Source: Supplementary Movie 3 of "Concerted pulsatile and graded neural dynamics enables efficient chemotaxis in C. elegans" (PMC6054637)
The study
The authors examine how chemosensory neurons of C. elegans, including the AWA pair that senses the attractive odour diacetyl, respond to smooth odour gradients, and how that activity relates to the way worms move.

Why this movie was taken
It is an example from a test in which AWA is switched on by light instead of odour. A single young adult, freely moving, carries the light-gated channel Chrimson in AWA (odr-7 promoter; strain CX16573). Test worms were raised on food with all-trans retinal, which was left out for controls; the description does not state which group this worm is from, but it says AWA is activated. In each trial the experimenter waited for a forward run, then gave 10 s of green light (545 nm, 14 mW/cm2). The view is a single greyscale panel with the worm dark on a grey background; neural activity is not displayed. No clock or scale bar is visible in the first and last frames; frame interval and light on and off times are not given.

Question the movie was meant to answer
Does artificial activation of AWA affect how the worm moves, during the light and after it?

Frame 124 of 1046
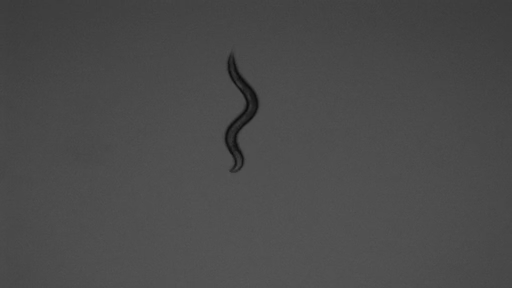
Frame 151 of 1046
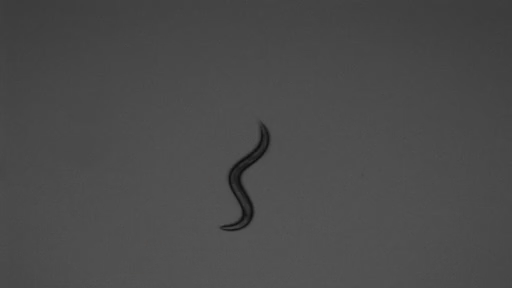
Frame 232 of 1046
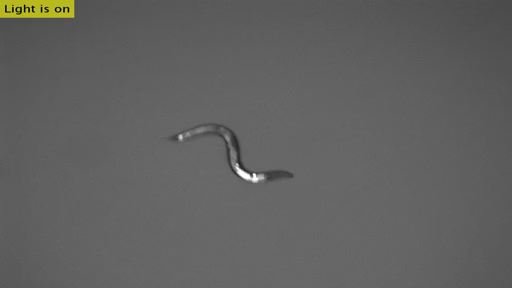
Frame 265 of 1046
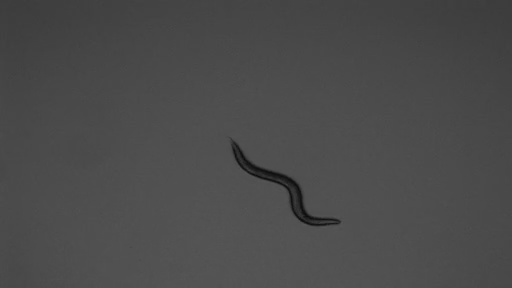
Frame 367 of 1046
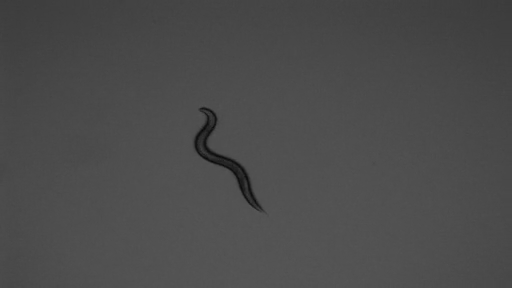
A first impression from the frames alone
Runs drift to one side while reversal-linked deep turns mostly go to the other. Seen: tail-to-head chords in the sampled frames rotate clockwise during most forward stretches, in light and dark. Examples are 124-151, 367-403, 537-597, 622-687, 746-772, 772-805, 874-895 and 976-1009. The reversal-linked turns that can be read go counterclockwise: 299 to 329, 329 to 358, 597 to 622 (these three by the shortest path), and 716 and 866 directly from the fold. Known: C. elegans crawls on one side, bends dorsoventrally, and usually makes omegas ventrally. Inference: if these omegas are ventral, this worm's steering drifts dorsally, so deep turns may partly undo run curvature. The veers during light would then be mainly a standing bias and not an AWA effect. Exceptions: frames 1-55 curve counterclockwise, the forward turn near 120 goes clockwise, and the run after the frame 716 omega first keeps turning counterclockwise. The fold side is not established for the turns around 217-223, 423-463 and 961-969.

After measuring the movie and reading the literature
One worm veers one way, folds the other
In this single worm, 12 of 13 forward runs drift clockwise while 9 of 10 deep turns go counterclockwise; part of the drift follows directly after the folds, light makes no detectable difference, and the belly side could not be identified with certainty.

A crawling worm changes course in two ways: it curves gently while running forward, and it folds deeply, usually after backing up. The first reader noticed that in this animal the two seem to go opposite ways. Tracing the midline in every decoded frame, with wave direction to mark forward runs and closed loops read by eye, bears this out for this one worm.

Nine of ten deep turns go counterclockwise, by 92 to 198 degrees, including those the reader could not read. The exception, at 103-115, is a shallow clockwise bend. Twelve of 13 forward runs rotate clockwise, at about 0.84 degrees per movie frame; removing 20 more frames after each fold leaves 9 of 12 and 0.63. The drift is clockwise whichever way the worm is heading.

Several results weaken it. Before about frame 165 there is no clockwise bias, and the first 50 frames curve the other way. About 40% of the first 66 degrees of drift falls in the first 20 frames after a fold. Eight of nine light periods look clockwise, but four begin just after a fold, and away from folds only five of eight are. So a rebound after each fold explains part of the drift, perhaps most.

Light makes no detectable difference. The reader's view that veering during light is not by itself AWA steering is reasonable, but the interval is wide, no worm without retinal is shown, and a slow effect of repeated light is not excluded.

Two further parts are untested. Deep turns are known to go through the ventral side (PMC5030097), and a dark gut-free region lies on the fold side at mid-body, but the outline points weakly the other way and no vulva can be seen. The gut pattern keeps its sides throughout, so the worm did not roll over. As for folds undoing run curvature, folds total +1085 degrees against -659 for everything else, and fold size does not follow the drift before it. Opposite signs in one worm could occur by chance half the time.

The source paper scores only whether a run continues during light (Supplementary Fig. 4; Methods). Broekmans et al. describe ventral folds and a signed bias after escape omegas, with the same sign as the turn. What is left is an opposite sign in one animal: modest and of a known kind. A test needs many worms with the vulva visible, with and without retinal.

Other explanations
1) Post-turn rebound accounts for most of the drift. About 30%. For: fastest in the first 20 frames after folds; light periods away from folds are 5 of 8. Against: 9 of 12 runs still clockwise after a 20-frame trim, drift continues to 68 frames.
2) AWA activation causes the veer. About 5%. Against: drift is also present in the dark, 9 of 12 dark parts against 8 of 9 lit. Limits: the light-dark interval is wide, and a slow effect of repeated light is not excluded, since the bias starts after the second light period and no no-retinal movie exists.
3) Selection artefact from removing left turns. About 10%, may add to 1. Against: fixed windows and trimming keep the sign. The light periods, which I had taken as an independent check, are weak once fold aftermath is removed.
4) Steering to an outside cue. Under 5%. Against: clockwise in all four heading quadrants.
5) Mechanical body set, lying side or agar: not separable from a neural bias in one worm; part of the best explanation.
6) Coincidence of sign: if folds are always ventral, one worm has an even chance of drifting to the other side. This limits any general claim.

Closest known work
PMC5030097 (opened by passages), Broekmans et al. 2016, nearest opened: deep turns are made through the ventral side; omega turns reorient ventrally, delta turns dorsally by over-turning, at equal rates, said to avoid navigational bias. Small signed heading biases in the escape reversal (+0.13 pi) and post-omega (-0.12 pi) phases. Same: one-sided folds and signed bias in a neighbouring phase. Different: their post-omega escape bias has the same sign as the omega; here run drift is opposite to the fold. What is left as new is only that opposite sign, in one worm.
PMC3818405 (opened), Peliti et al. 2013: runs between sharp turns are gently curving; individuals keep direction. No signed comparison of run and omega in the passages read.
PMC2982830 (opened), Stephens et al. 2010: continuous dynamics between abrupt turns contribute to orientation loss; no dorsal or ventral bias found in the passages searched.
PMC4880447 (opened), Hums et al. 2016: shallow turning in runs; not compared with omega side in the passages read.
PMC3391229 (opened): its reference list names Pierce-Shimomura, Dores and Lockery 2005, 'Analysis of the effects of turning bias on chemotaxis in C. elegans'. From its title the most direct precedent, but not returned by search: a lead, unread.
PMC3614513 (search result only, not opened): tyramine and the ventral escape turn.

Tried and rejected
Vulva search by straightened averages: cues conflict, none resolved. Compensation of drift by turn size: no relation. First segmentation cut turns at heading extremes, which can inflate opposite drift; replaced by fixed windows and trimming. Light periods as a check independent of turns: weakened, since four of nine begin just after a fold and only 5 of 8 are clockwise away from folds. Light-dark equality: not shown, interval too wide. Outside cue: drift is clockwise in all heading quadrants. Automatic head assignment failed at frame 223; corrected from images. Different-worm or roll-over check: gut pattern constant in nine lit periods. Movie 2 cannot supply signed run and fold data. Mean head curvature looked larger in dark than light; not claimed, as heading does not differ and bend phase was not balanced.

